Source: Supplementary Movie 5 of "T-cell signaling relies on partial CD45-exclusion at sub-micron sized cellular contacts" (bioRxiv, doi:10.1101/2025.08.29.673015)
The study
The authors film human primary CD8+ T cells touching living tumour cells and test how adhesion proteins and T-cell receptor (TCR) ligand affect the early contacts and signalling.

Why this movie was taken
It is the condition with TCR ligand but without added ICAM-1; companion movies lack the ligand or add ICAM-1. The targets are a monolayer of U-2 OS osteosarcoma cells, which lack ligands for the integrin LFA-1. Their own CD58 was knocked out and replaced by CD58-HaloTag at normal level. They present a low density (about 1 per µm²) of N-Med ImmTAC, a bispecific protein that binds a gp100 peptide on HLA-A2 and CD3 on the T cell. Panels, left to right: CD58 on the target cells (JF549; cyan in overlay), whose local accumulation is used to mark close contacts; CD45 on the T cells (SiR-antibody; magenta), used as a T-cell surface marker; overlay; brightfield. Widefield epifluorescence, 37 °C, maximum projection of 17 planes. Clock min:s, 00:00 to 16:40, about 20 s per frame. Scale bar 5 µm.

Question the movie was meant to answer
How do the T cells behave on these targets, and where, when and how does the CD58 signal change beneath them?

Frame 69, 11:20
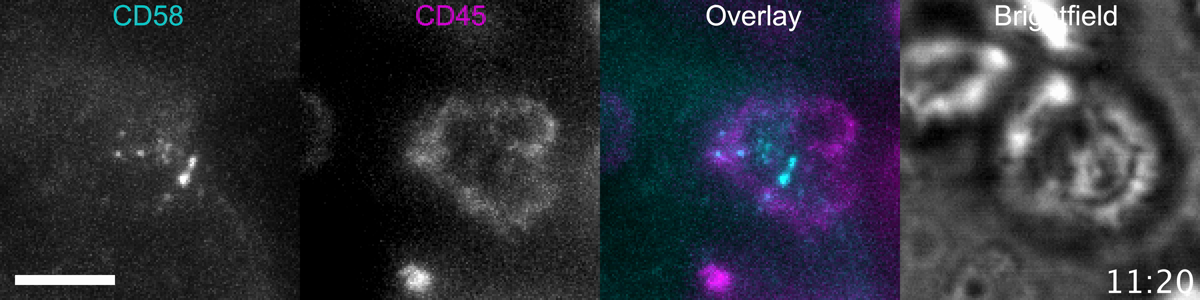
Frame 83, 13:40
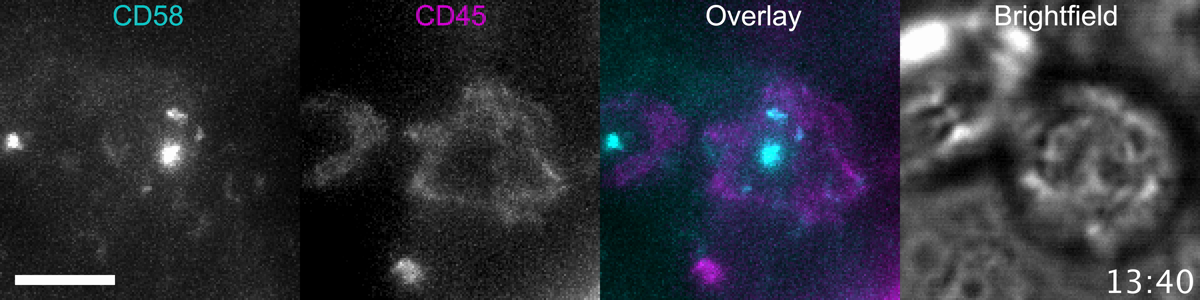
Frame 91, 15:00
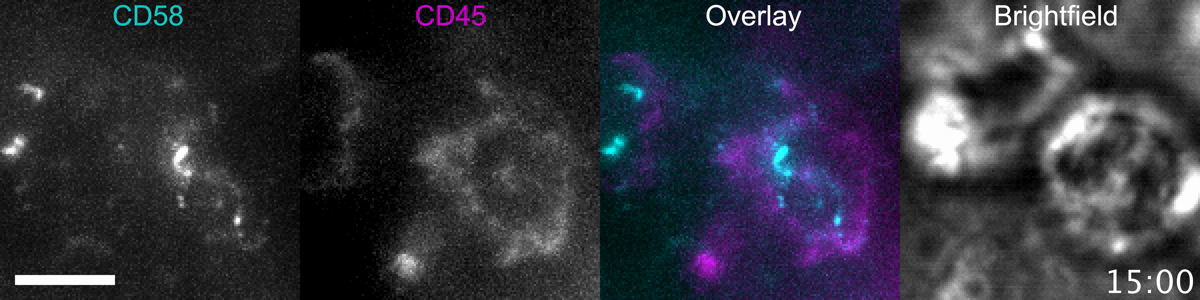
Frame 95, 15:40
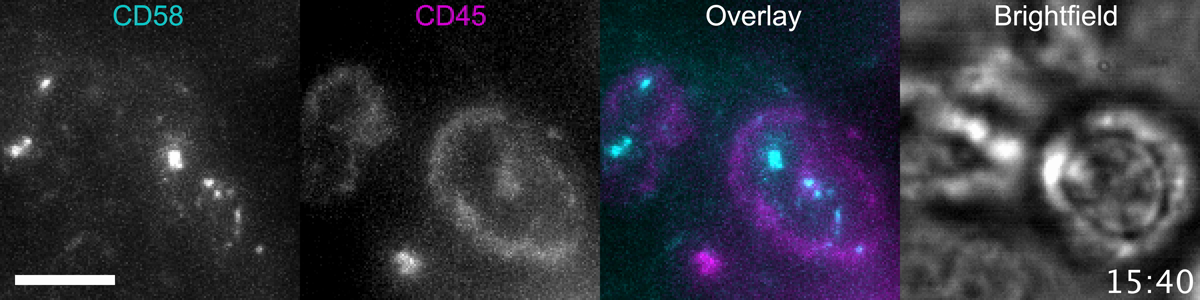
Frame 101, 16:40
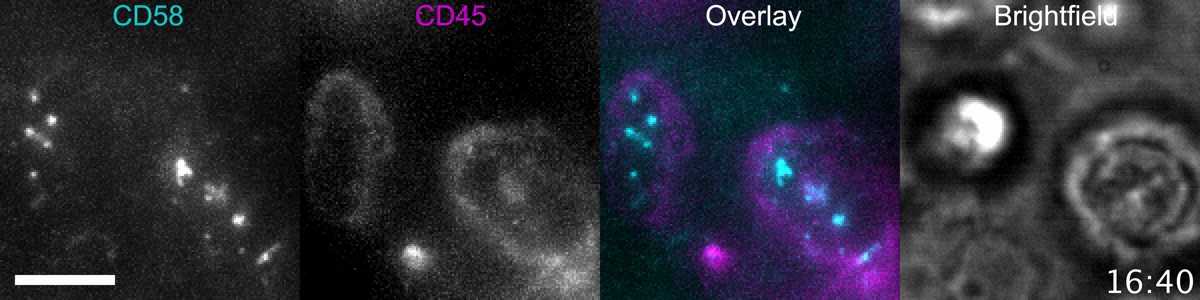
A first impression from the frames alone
Late contacts line up close to what looks like the target cell's margin. Seen: at 14:40–16:40 the contacts form an oblique row about 6 µm long. Its outer end seems to meet the faint oblique border where target CD58 background falls to dark. That border is easiest to see around 07:00–08:20. Much of the late CD45 footprint extends over the dark side, where few contacts form. Inference: the T cell may have moved onto a target margin, so available CD58 or edge topography, rather than T-cell organisation, sets where contacts form. This could also explain why contacts lie on one side and never fill the CD45-dim centre. The border is faint late in the movie, so the alignment is approximate.

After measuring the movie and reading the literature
T-cell contacts near a target edge, not governed
Late in this movie one T cell's contacts form a slanting row whose far end reaches the edge of the bright target area, but the contacts do not clearly gather at that edge, the row also roughly follows the T cell's own long axis, and contacts were even fewer while the cell sat wholly inside the bright area, so the edge does not explain why contacts are sparse.

The tests that would settle this, a target membrane label, a contact marker other than CD58, and many T cells at margins and centres, cannot be run here. The rotation test that could be run did not reach significance. What follows is one T cell plus one field of a companion movie.

The first reader asked whether a late row of CD58 contacts reflects a target-cell margin rather than the T cell. The margin is real: a steady oblique border divides CD58-bearing target from a darker area throughout. From 14:40 the contacts form an oblique set whose outer end reaches that border at 16:20-16:40. Whether the dark area is glass, a thin sheet or a CD58-poor neighbour is unknown; the paper calls the monolayers contiguous.

The rest is weaker. The dark side takes 5-18% of the late CD45 footprint, not much of it. Contacts lie a median 1.8-2.9 µm from the border, against 2.3-2.9 µm for random positions: slightly nearer, not clustered. The row (45-62 degrees) is not parallel to the border (72) and roughly follows the T cell's long axis (50-65), though it departs from it by 13-16 degrees in the last two images. Only 0-3 of 109 late contacts lie on the dark side, where typical contacts would be detected, but rotating the pattern gives so few in 3-26% of cases.

The margin does not explain sparse contacts. For the first eight minutes 0.2-0.3% of the footprint was dark, yet contacts were fewer (7-9 against 15.6 peaks per frame). Overlap of 7.5-10% in the middle of the movie came with 8.0-9.4 peaks, so number follows time, not overlap. Sparse contacts are the paper's general finding without ICAM-1.

In Movie 7, same condition, 1256 of 1292 detections (each image counted twice) lie on CD58-bright target, 54% of the CD45 area, but not nearer its edge than random positions. Some T cells there may touch nothing, so the contrast is an upper figure. In Movie 6, with ICAM-1, 743 of 1001 contacts lie on the dim side of a three-fold CD58 border.

My reading, about 55%: CD58-bearing target limits where contacts can be seen, nearly by definition of the marker, and the row mainly follows a lengthening T cell that happens to be near a margin. The cause is inferred. Nearest known work is PMC10036606: CD58 accumulates exclusively in close contacts. The paper does not report contact position relative to edges; Fig. 3a stops before the row and Fig. S5g is uncommented. The residue is a caution for counting contacts at margins.

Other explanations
1. Target margin or its topography organises the row (first reader). For: outermost contact meets the border at frames 99-101; bright rim suggests a fold or side wall; contacts up to 0.5 µm nearer than random with the oldest border. Against: row not parallel; no edge enrichment in Movie 7. About 0.15.
2. Chance placement of a few clusters in one cell; not excluded by the rotation null. About 0.25.
3. Moderately lower CD58 prevents contacts. Against: in Movie 6 contacts cross a roughly three-fold background border, 743 of 1001 on the dim side against 65% of footprint; ICAM-1 is present there, so the control is imperfect. About 0.05.
Sub-case of the best explanation, untested: the dark side is CD58-poor membrane where contacts form unseen. The paper says monolayers are contiguous; no CD58-independent marker can decide it.

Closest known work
Nearest opened: PMC10036606 (passages), same group: T cells on bilayers form small contacts in which CD58 accumulates exclusively; footprint and contact number grow during spreading. Same: CD58 marks contacts, more contacts later. Differs: bilayers without target-cell margins. What is left as new: only the untested description of one T cell's row ending at a target margin. PMC11969063 (opened): review of CD2/CD58 close contacts; passages returned contain nothing on target edges. PMC8121105 (search abstract only): T cells crossing brain endothelium at tricellular junctions; borders as special sites, but diapedesis. PMC6628812 and PMC8222282 (search abstracts only): T-cell surface topography and contacts. Searches 23-25, 32-34 and 38 returned no paper on CD58 contacts aligning with tumour-cell margins.

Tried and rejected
Automatic CD45 outlines failed on ring-shaped late footprints; convex hulls used instead. A late border drawn without masking contacts bulged outward with contact glow; replaced by masked and earlier borders. Brightfield registration of the target gave inconsistent shifts and is not used.

